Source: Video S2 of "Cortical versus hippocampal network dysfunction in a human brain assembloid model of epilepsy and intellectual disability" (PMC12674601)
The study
The authors grow assembloids from human iPSCs carrying gain-of-function variants of SCN8A (sodium channel Nav1.6), which cause developmental and epileptic encephalopathy 13. They fuse cortical or hippocampal organoids with ganglionic eminence (GE) organoids and compare network activity with control lines.

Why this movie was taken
It is part of the two-photon imaging of spontaneous calcium activity. Frames are labelled Mut P1 Cx+GE: cortical+GE assembloid from patient 1 (SCN8A p.R1872L). Neurons express GCaMP7f from a synapsin-promoter AAV (shown yellow, brighter when calcium rises), added at days 88-95 and imaged 14-16 days later. Methods give 31 frames per second and a 0.5 × 0.5 mm field (512 × 512 pixels, about 1 µm per pixel). One panel, but the first and last frames show different fields and different author text labels, so two recordings are probably joined. The printed clock reads 0.000 at the start and 96.612 at the end, probably seconds; whether it runs continuously across the join is unsure.

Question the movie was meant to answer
When does calcium change in individual neurons, and how does the timing in different cells compare within each recording?

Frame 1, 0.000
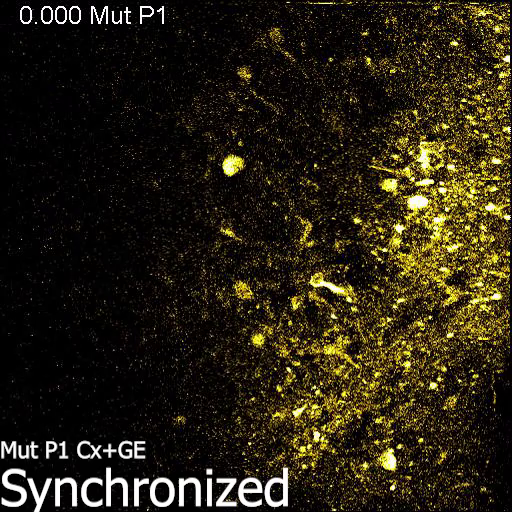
This assembloid joins cortical tissue, which mainly supplies excitatory glutamatergic neurons, to ganglionic eminence tissue, whose inhibitory interneurons normally migrate into cortex and shape when its cells fire. Nav1.6 clusters at the axon initial segment and helps set the spike threshold. A gain-of-function variant such as R1872L is known to let more sodium in, often by impairing channel inactivation, so neurons carrying it should fire more readily. Spikes open voltage-gated calcium channels, and GCaMP7f brightens as calcium enters, then fades over hundreds of milliseconds, so it reports bursts better than single spikes. The synapsin promoter restricts it largely to neurons, but does not separate excitatory from inhibitory ones.

At this moment a few somata are bright, one neuron shows a ring-like soma with a strongly lit process, and many small profiles, probably neurites or partly sectioned cells, sit in a diffusely glowing neuropil. Several other somata are dim. The nearly dark region may lack labelled neurons or lie outside the focal plane, so it need not be silent. Bright cells could be active, or simply express more sensor or hold high resting calcium. The authors label this recording synchronized, but one frame cannot show timing; the test is whether separate somata rise and fall together.

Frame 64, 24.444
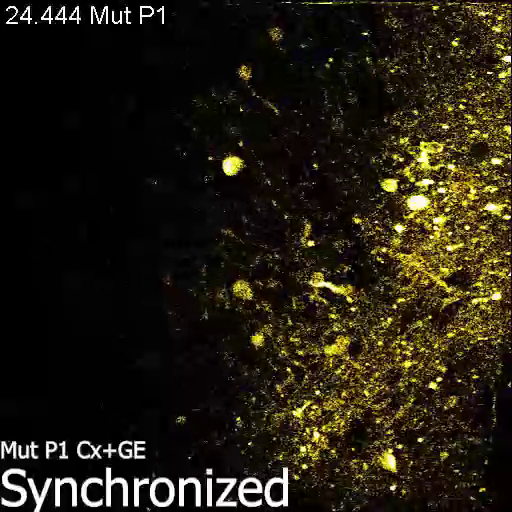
A group of separate neurons raised calcium together and then recovered, the first complete shared network event here. Several of the same cells were already dimming over the opening 6 s, probably the tail of an event that began before recording. The lower neuron's process then brightened first, half-way up by about clock 8.9, followed by a soma about 250 µm away near the top of the field at 12.0, the soma beside the ring-like neuron at 13.6, and a process near the top and the curved neurite above the ring-like neuron at 14.4 to 14.7. They peak around 13 to 16 and have lost half their rise by 17 to 20, so recruitment was staggered over several seconds.

Several seconds of raised calcium outlasts a single-spike GCaMP7f transient, so these neurons probably fired bursts, perhaps spread by recurrent glutamatergic synapses and made easier by the Nav1.6 variant. The brightest somata barely changed, so their brightness more likely reflects sensor level, saturation or steadily high calcium than participation in this event. One oblique neurite stayed bright, so recovery was not uniform.

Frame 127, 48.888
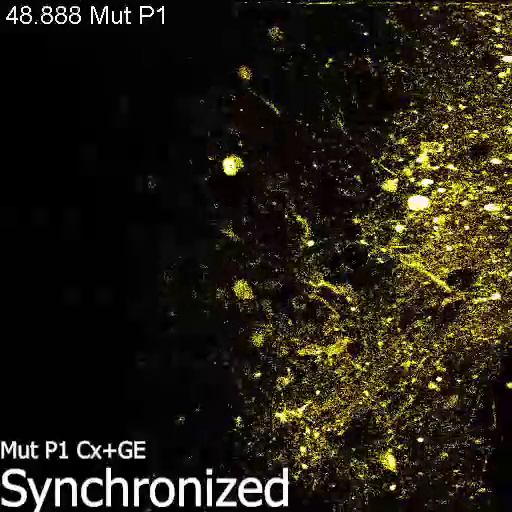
The network fired a second shared event, and much the same neurons took part, which strengthens the case for synchrony. At clock 32.6 the soma beside the ring-like neuron, the curved neurite above it and the distant neurons and processes near the top of the field are bright together, about 18 s after the first event. The order resembles the first: the lower neuron's process is half-way up by 28.3, the distant soma by 29.5, the curved neurite by 30.7 and the soma beside the ring-like neuron by 31.4.

Recovery differs between cells. The neurites have lost half their rise by 35 to 37, but both somata hold theirs until 39 to 40. Larger volume and slower calcium clearance, or longer firing, could explain this. The ring-like neuron and its process do not join; they fade smoothly across the event, by about a quarter, so they may be losing resting calcium or leaving the focal plane.

By 48.9 the curved neurite and lower processes brighten again while the soma beside the ring-like neuron is still near baseline, the start of a third event. Recurrent excitation followed by a refractory period, such as synaptic depression or afterhyperpolarization, could space such bursts, but these frames cannot test that or isolate the Nav1.6 contribution.

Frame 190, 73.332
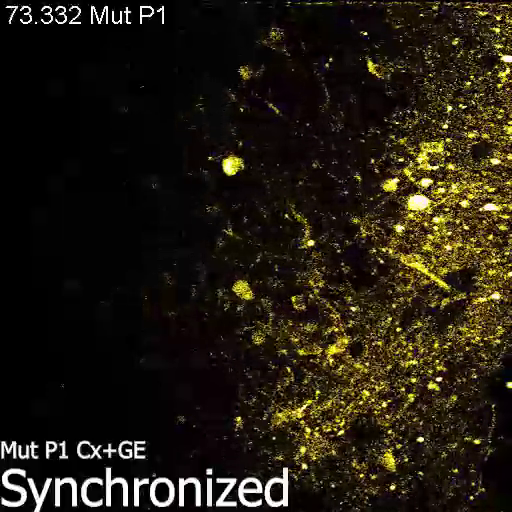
The network completed its third event and fired a fourth, so shared calcium rises now recur about every 17 to 18 s. The third was the tightest yet: the soma beside the ring-like neuron, the curved neurite and the distant soma near the top all reach half-rise at about 49.3, within a second of the top process. All have recovered through 57.0 to 61.3.

Synchrony is looser in the fourth event, which takes about 6 s to recruit its members. A neurite at the tissue edge leads at 63.6 and the lower neuron's process follows at 65.2. The soma beside the ring-like neuron reaches half-rise at 66.0, with a rise about a quarter smaller than before, and is already fading when the curved neurite peaks at 69.1. The distant soma comes last, at 69.5, and is still bright at 73.3, although it led that soma by nearly 2 s in the first two events.

A repeating core whose order changes suggests recurrent excitation with several possible starting points, restarting after slow recovery such as vesicle replenishment or a decaying afterhyperpolarization. The ring-like neuron's arched process instead roughly halves in a smooth decline through both events, so focus drift or falling resting calcium fits better than weaker recruitment. Gain-of-function Nav1.6 could ease each restart, but only control assembloids could show that.

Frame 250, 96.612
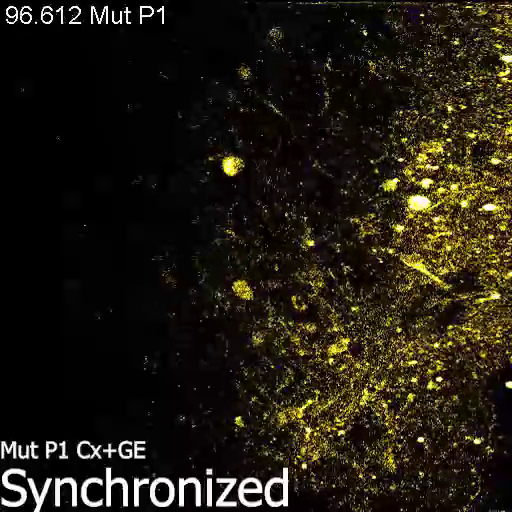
The network fired a fifth shared event and returned near baseline, keeping the 16 to 20 s spacing. After a quiet stretch from 77.2 to 81.1, a neurite at the tissue edge reached half-rise at 83.0, processes beside the brightest soma at about 84 and the lower neuron's process at 85.0. The curved neurite and the soma below it followed together at 85.4, and the distant soma near the top came last, at 88.5, when the edge neurite was already dimming.

Axonal conduction and synaptic delays take milliseconds, so a spread of over 5 s suggests gradual recruitment through repeated bursts or separate sub-bursts, rather than one passing wave. The distant soma is still bright at 92.7 because it started late: it stays up about 6 s, no longer than in earlier events, so slow clearance is not needed. Having led the soma below the curved neurite in the first two events and trailed it in the last two, it is not a fixed follower.

The soma below the curved neurite has its largest rise yet, then dims to a ring by 92.7, probably because GCaMP7f is largely excluded from its nucleus. The very brightest somata stay nearly steady, at or near display saturation, while another bright soma lower in the tissue has faded steadily to a little over half its starting level. The synchrony therefore belongs to a subset of neurons; its dependence on Nav1.6 remains untested here.

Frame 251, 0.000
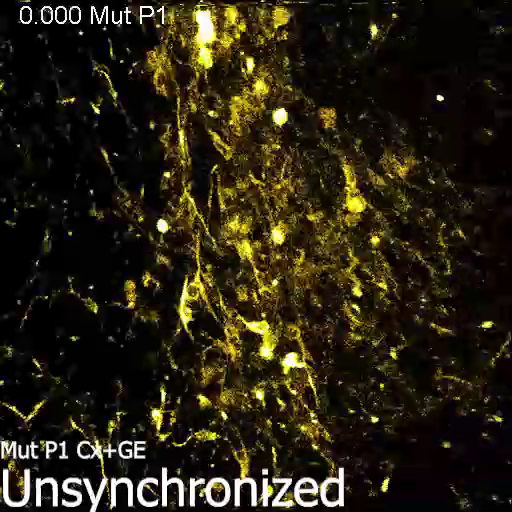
A different population of neurons is now in view, so nothing that changed since the last frame is a calcium event: the clock has restarted at zero, and this is a second recording from the same patient line, though whether from the same assembloid is unknown. Here neurons lie in a dense strand of somata and neurites, some running together for well over 100 µm, perhaps as loosely bundled axons or dendrites. Several somata and their attached processes are bright, while others beside them are dim.

That mixture could mean that cells are in different phases of activity, but uneven sensor expression or steadily high calcium would look the same. The authors call this recording unsynchronized; the test is whether neighbours rise at independent times. If so, the Nav1.6 variant alone does not guarantee shared bursts. Neurons could fire from their own excitability where recurrent glutamatergic coupling is weaker or local inhibition stronger, but this frame cannot distinguish these.

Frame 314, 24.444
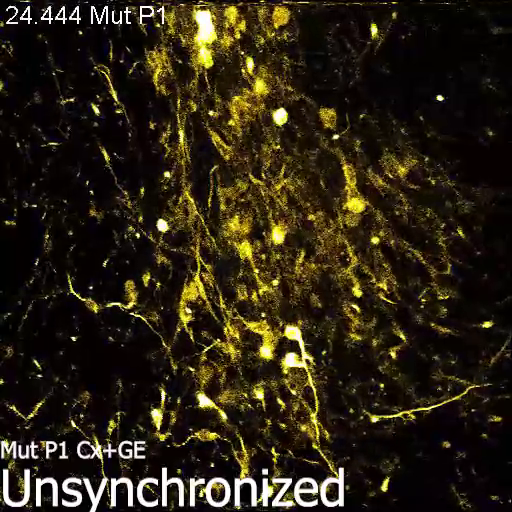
A few separated cells raised calcium almost together at the start, but no field-wide burst swept the strand in a window longer than the 16 to 20 s cycle of the first recording. A soma beside the brightest lower neuron and its process, a winding neurite outside the strand some 180 µm away, and a neurite on the opposite flank all passed half-rise at about 2 to 3 s. This could be a small co-active group or coincidence.

Later onsets are scattered. A lower neuron rose with the first group, peaked near 6, fell back by about 13, then rose again at 15.9 and stayed bright. A long neurite on the opposite side emerged at about 8 and was strong by 12 to 14. Two small neurite sites lit only briefly, near 8.5 and 16.6. An angular soma in the strand, bright at first, faded gradually, by about a tenth by 12.

Most newly lit cells stay bright through 24.4, suggesting sustained or repeated firing, or slow calcium clearance, rather than single spikes. Persistent Nav1.6 current could prolong firing within a cell without recruiting the whole network, but that is a guess. Slight focus drift might explain the angular soma and a strand soma whose dark centre filled in; it explains less well the fast rises or the lower neuron's rise, relapse and second rise beside steady cells.

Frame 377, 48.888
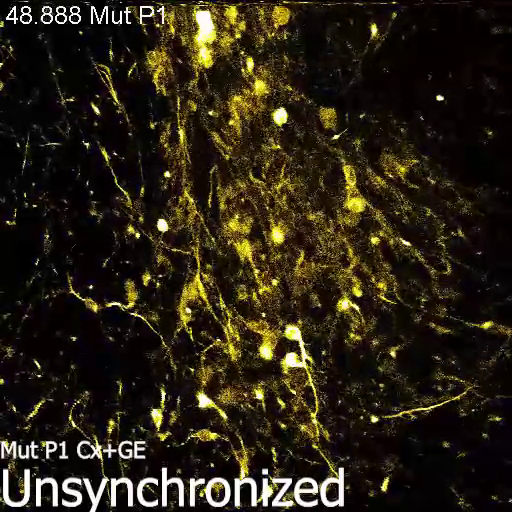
One more neuron switched on abruptly, and the strand still produced no field-wide burst in nearly 49 s, about three cycles of the first recording. A soma at the strand's edge, indistinct until then, passed half-rise at about 43.5, went from baseline to most of its height in under a second, and stayed bright with its curved process to 48.9, while the nearby bright somata barely changed. So fast and confined an onset points to a real calcium rise rather than focus drift, and fits firing driven by the cell's own excitability, or by input few neighbours shared. A bright spot on a flank process about 80 µm away appeared within the same second or two, so even this onset was not strictly alone. Easier spike initiation through mutant Nav1.6 could contribute, but this recording cannot show it.

Other changes were slower and went in opposite directions: a thin neurite on the far side strengthened by about 32.6, the long neurite thinned and faded from the outer end between about 33 and 40, and the flank neurite lit since the start was lost by about 46. Calcium clearance or slight focus drift could explain these.

The soma lit by 3.9 is still bright some 45 s later, but at the top of the display range, so slow changes in its calcium would not show.

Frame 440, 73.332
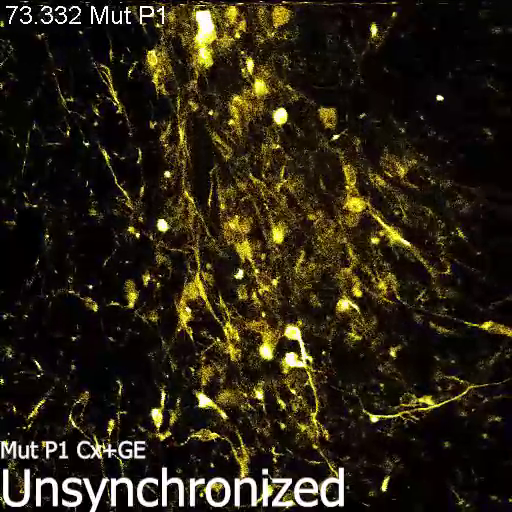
A small local group in the strand fired together, the nearest this recording has come to a shared event, but it did not spread across the field. At about 53.3 a round body and fine, beaded neurites beside it rose within a second, and further neurites along the strand followed at 53.9 to 54.7, spanning roughly 140 µm in all. They had lost half their rise by 58 to 60, much like the transients of the first recording. They could be one neuron's branches or a few coupled cells. A small profile nearby lit at the same time and stayed on, and the angular soma brightened at 59.0.

Other cells changed around this moment more slowly or in the opposite direction. A spindle-shaped process or slender cell beside a soma on the far flank filled in between about 48 and 54 and stayed strong; the winding neurite, lit since the start, fell between 54 and 57; the long neurite recovered out to the field edge. Such clustering could reflect a small focus shift, but focus alone would not give the group's quick rise and fall beside steady somata.

Later onsets were again scattered: a fine strand process flashed near 68, a cell at the far edge rose through 69, and a soma with its process beside the long neurite appeared at about 72. A fall after some 50 s suggests a sustained depolarized or bursting state that ended in the winding neurite. Persistent Nav1.6 current could support such a state, but this is a guess.

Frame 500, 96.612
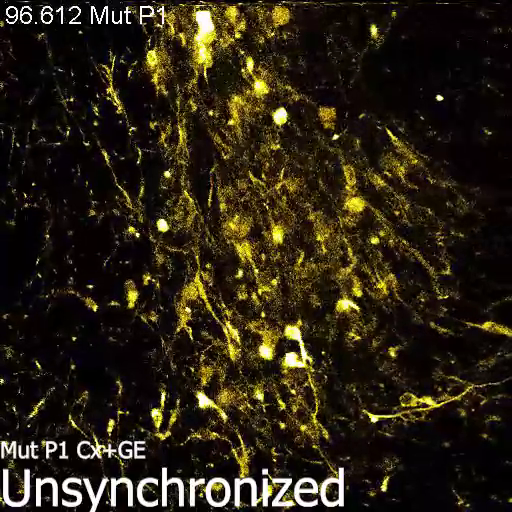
The strand ends without a field-wide burst: over nearly 97 s, in which the first recording fired five, its neurons changed calcium mostly at different times, with only small local groups. A fine strand process that had flashed near 68 flashed again near 80 and rose a third time at about 91, so it repeats roughly every 12 s on its own rhythm. The lower end of the neurites that fired at 53 brightened again at about 79.5, and the angular soma rose weakly near 80.

The spindle-shaped process on the far flank was still strong at 77.2, had lost half its signal by about 84.6 and was only a thin trace by 88.9. The soma it abuts stayed bright, as did the long neurite and the brightest lower neurons. The small strand profile that had lit at about 53 dimmed by some 40% of its rise, while a neurite further out on the flank strengthened at about 82.

The spindle's decline over several seconds is much slower than GCaMP7f's own decay, so it probably reflects waning firing or slow calcium clearance, unless it slipped out of focus. It may belong to a separate slender cell, so the neighbouring soma's steadiness says little about it.

One patient line therefore shows both shared and largely independent activity. Local wiring, inhibition or maturity may decide which appears; without controls, these recordings cannot assign either pattern to Nav1.6.

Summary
Neurons in these assembloids fire from their own excitability, set partly by Nav1.6, and from synaptic input. GCaMP7f reports the calcium that enters during firing. In the first recording, separate neurons raised calcium together in five events peaking around 13 to 16, 32 to 34, 50 to 52, 67 to 71 and 85 to 91 s, mostly recovering between them; cells dimming at the start probably show the tail of an earlier one. Recruitment took about 2 to 6 s per event and its order changed. The very brightest somata hardly changed, while the ring-like neuron and another bright soma faded smoothly. This fits recurrent excitation that spreads, stops and restarts after recovery, though that mechanism is inferred.

In the second recording, neurons in a dense strand changed mostly at different times. A soma, a winding neurite and a flank neurite lit together at 2 to 3 s, a long neurite from about 8 and an edge soma abruptly at 43.5. A local group along the strand fired at 53 to 55 and recovered by about 60. The winding neurite fell between 54 and 57, and a spindle-shaped process faded around 85. No field-wide burst appeared in 97 s. The same patient line therefore showed both patterns, so the variant alone does not dictate synchrony; local wiring, inhibition or maturity may contribute.

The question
The movie answers it largely. In the first recording, a subset of neurons rises within the same few seconds, five times, every 16 to 20 s; the third event is tightest, with distant somata reaching half-rise together at 49.3, and the fourth and fifth are loosest. In the second, onsets are scattered, at about 2 to 3, 8, 15.9, 43.5, 53 to 55, 69 and 72 s and later, with small groups but many neighbours steady. Frames are 0.39 s apart, so they order cells across seconds but cannot resolve synaptic delays or single spikes. Focus drift may mimic the slower changes in both recordings. A companion movie of isogenic control tissue from the same study shows scattered onsets without such regular bursts, and the patient 2 movie also joins a synchronized and an unsynchronized recording. Single examples like these cannot assign either pattern to Nav1.6.

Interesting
1. Single neurons in the strand hold raised calcium for tens of seconds; the winding neurite rose at about 2 s, stayed bright to about 53, then fell over a few seconds. This could be a plateau or bursting state supported by persistent sodium current, which is raised in mouse interneurons carrying R1872W (PMC11529981). Confidence is low to moderate because focus may shift. Test with patch clamp during volumetric imaging, and a persistent sodium current blocker.

2. Firing order changes between shared events: the distant soma led the soma beside the ring-like neuron by nearly 2 s in the first two, matched it in the third and trailed it by about 3 s in the last two. This suggests several possible starting points rather than one pacemaker with fixed followers. Confidence is good for the timing, low for the mechanism. Test with full-rate analysis of many cells, an interneuron reporter and glutamate receptor blockers.

3. Very bright, rounded somata stay nearly steady in both recordings, partly because they saturate the display. They may be stressed or overloaded with sensor, or hold high resting calcium; a protocol for these assembloids warns that diffusely bright cells may be dead or inactive (PMC13054417). The cause is uncertain. Test with calcium lifetime imaging, tetrodotoxin, a viability dye and lower viral dose.

